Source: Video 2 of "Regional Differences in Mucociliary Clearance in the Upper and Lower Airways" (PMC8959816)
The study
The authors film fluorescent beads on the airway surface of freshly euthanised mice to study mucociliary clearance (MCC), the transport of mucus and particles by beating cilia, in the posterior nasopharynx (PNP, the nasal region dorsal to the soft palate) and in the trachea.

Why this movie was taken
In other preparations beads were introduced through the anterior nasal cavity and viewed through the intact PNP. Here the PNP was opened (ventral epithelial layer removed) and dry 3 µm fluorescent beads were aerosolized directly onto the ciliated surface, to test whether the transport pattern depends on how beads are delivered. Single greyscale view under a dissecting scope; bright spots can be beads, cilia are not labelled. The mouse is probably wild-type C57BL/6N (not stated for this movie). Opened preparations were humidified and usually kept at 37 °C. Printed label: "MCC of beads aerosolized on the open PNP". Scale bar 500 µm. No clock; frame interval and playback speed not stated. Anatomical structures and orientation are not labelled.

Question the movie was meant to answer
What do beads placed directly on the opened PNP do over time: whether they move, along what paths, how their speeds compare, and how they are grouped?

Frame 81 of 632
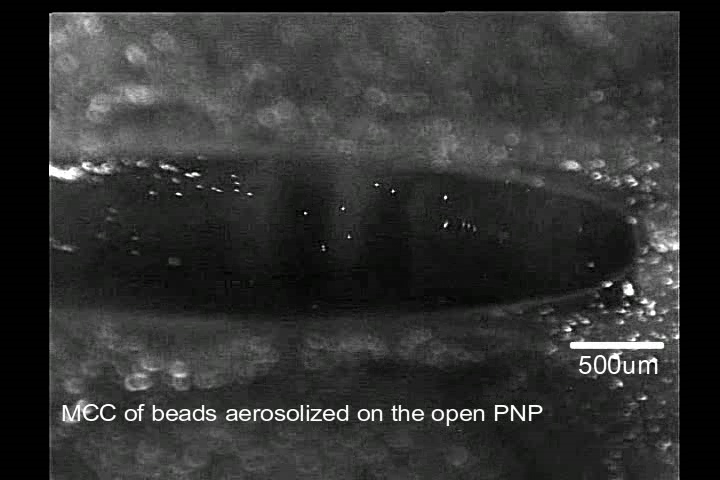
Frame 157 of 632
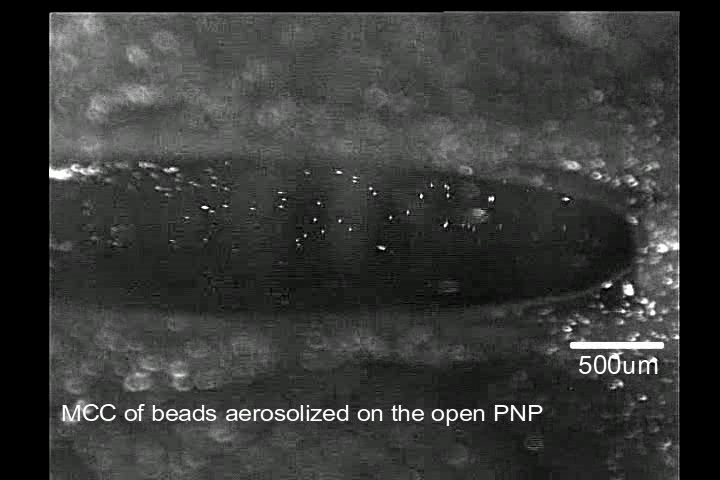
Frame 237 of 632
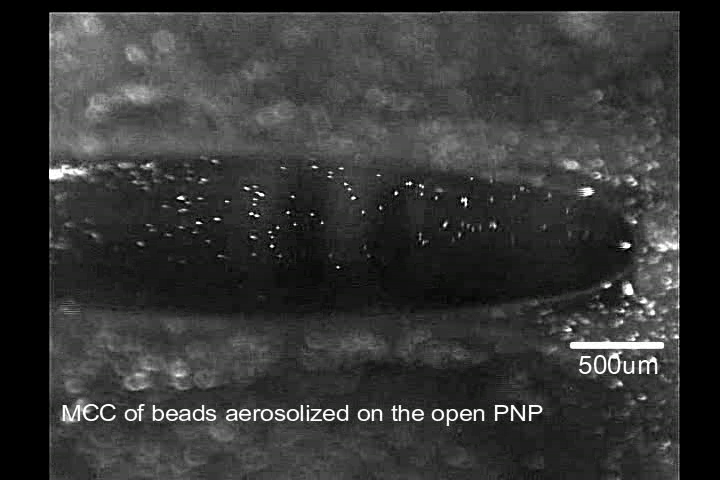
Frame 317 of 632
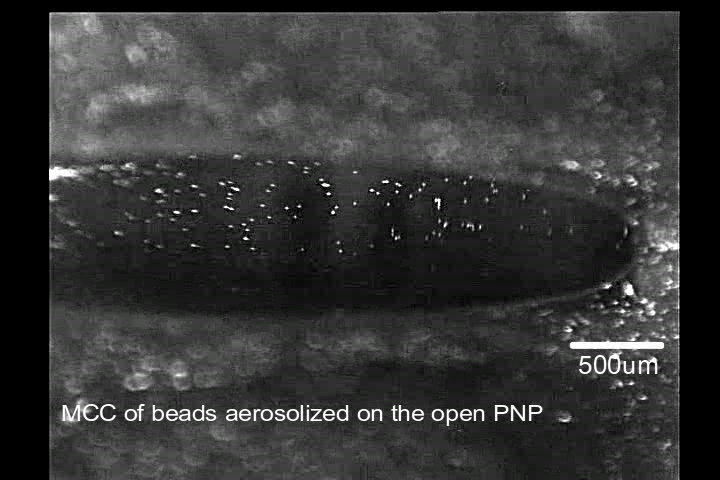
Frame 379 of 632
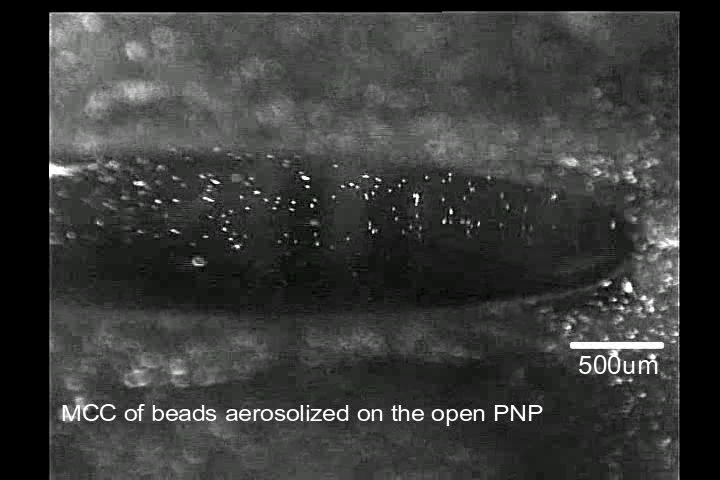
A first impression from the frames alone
Beads placed directly on the lining ride as one nearly rigid sheet of single beads and small groups, without being gathered into large clumps. Seen: mid-channel beads advance at about 1.6-1.8 µm per frame, and a bright pair, neighbouring clusters and many single beads keep their arrangement over long intervals. Established: coordinated cilia can move a mucus layer in airways, and cilia-driven watery fluid can also carry particles. Inference: the low internal shear suggests a cohesive mucus layer, or very evenly matched cilia under thin liquid. Grouping then mostly records where beads landed, so any clumping after delivery through the nose would arise upstream or during delivery.

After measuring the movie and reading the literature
Beads ride nasal mucus nearly as one sheet
Beads dusted onto the opened back of a mouse's nose travel together at almost one speed and mostly keep their places, as the authors report, but the layer slows and tightens toward the exit and a few beads stay stuck while the rest flow past.

What cannot be tested here comes first. Mucus is not labelled and was not washed away, so this movie cannot show that a gel, rather than smooth fluid over matched cilia, carries the beads. Everything below is one movie of one mouse unless stated.

The posterior nasopharynx is densely ciliated and clears particles toward the throat. Beads were dusted onto its opened surface to ask whether the rafts seen after nasal delivery form during transport. The first reader saw one nearly rigid sheet of single beads and small groups.

The pixels mostly agree. Of 332 tracks in the channel, 309 move clearly, at about 0.335 px/frame or 1.8 um/frame mid-channel. There, 208 of 217 close pairs keep their spacing within 20%; over the whole field, 637 of 813 do. In the opened trachea close neighbours show about five times more relative motion, on 25 pairs.

'Rigid' goes too far. Beads slow by about a quarter toward the exit. Near it, 259 of 284 across-channel pairs and 334 of 406 along-channel pairs tighten, while 31 of 37 along-channel pairs near the rounded end stretch. Projection of a curved wall may contribute. Large rafts do not appear, but the upper tail of spot size grows mid-channel, and small mergers cannot be excluded: of six checkable approaches, five stayed two spots and one became single.

The reader missed a fixed row within the moving layer. One bead arrives and stops. At another site a dim bead arrives, a bright one leaves, and the brightness lost by the fixed spot matches the gain. The paper says adherent beads were never seen here in normal mice, so this looks like an exception, but a strand or damage is as likely.

Other movies: the intact preparation agrees locally, with few beads, and also slows and tightens. The breach movie does not agree in my measurement, probably because fixed and moving beads are mixed. Long-range rigidity fails in both Videos 1 and 2.

A deformable mucus blanket remains the best reading, resting on the authors' own experiment in which mucus crosses a gap without cells. That clumps form during delivery is an inference, theirs and the reader's.

The central finding is what the paper concludes from this movie: no large rafts, about the same rate, likely on a mucus blanket, clumping probably on introduction. I add numbers and limits. It is already in the source paper.

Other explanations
1. Evenly matched cilia under thin liquid, no gel (about 20%). Any smooth velocity field keeps neighbours together, so kinematics cannot separate it. Beads pass the fixed row at 0.32-0.33 px/frame against 0.33 farther away, with only 5 samples within 7 px: too few to test for a wake. Against: the paper's transport over cell-free gaps and stretched mucus.
2. Field drift or camera motion: excluded, tissue and fixed spots stay put.
3. Downstream tightening is foreshortening: not excluded. A wall sloping away along the channel would shrink along-channel pairs most, but across-channel pairs shrink more (0.80 against 0.90), so that alone does not suffice; sideways curvature might add. In Video 1 a raft shortens from 61 to 34 px as it slows (1 raft).
4. Progressive ciliary gathering into large clumps: disfavoured by stable median spot size, but the tails and the tightening go part of the way toward it.
5. Fixed row is dust on the optics: disfavoured by one arrest and one brightness-conserving release. A strand or damaged patch remains possible.

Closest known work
PMC8959816 (source, opened): same movie, same statement, same inference about clumps. Left over: numbers for pair spacing, shear and tightening, and the fixed row. PMC6170422 (opened, passages): mouse trachea, beads coalesce into rafts, speed independent of raft size, some plaques fixed; differs in region and has no sheet. PMC8827335 (opened, one passage; abstract opening): ciliary waves and mucus transport in excised airways of other species; the passage read reports no bead-pair test. PMC5510807 (abstract opening only): beads in water over nasal cilia, the thin-fluid rival.

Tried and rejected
Strict rigidity: rejected by gradients and by stretching upstream and tightening downstream. Speed depending on spot brightness: none found. 'No zone enlarges' from my first draft: withdrawn, the upper tail of spot size rises mid-channel. Wake behind fixed beads: too few samples. Speed in mm/min: not computed, playback rate unstated. Video 9 as support: not usable, and numerically against. The velocity-shuffle null destroys spatial coherence, so it is not evidence for a gel over smooth fluid.

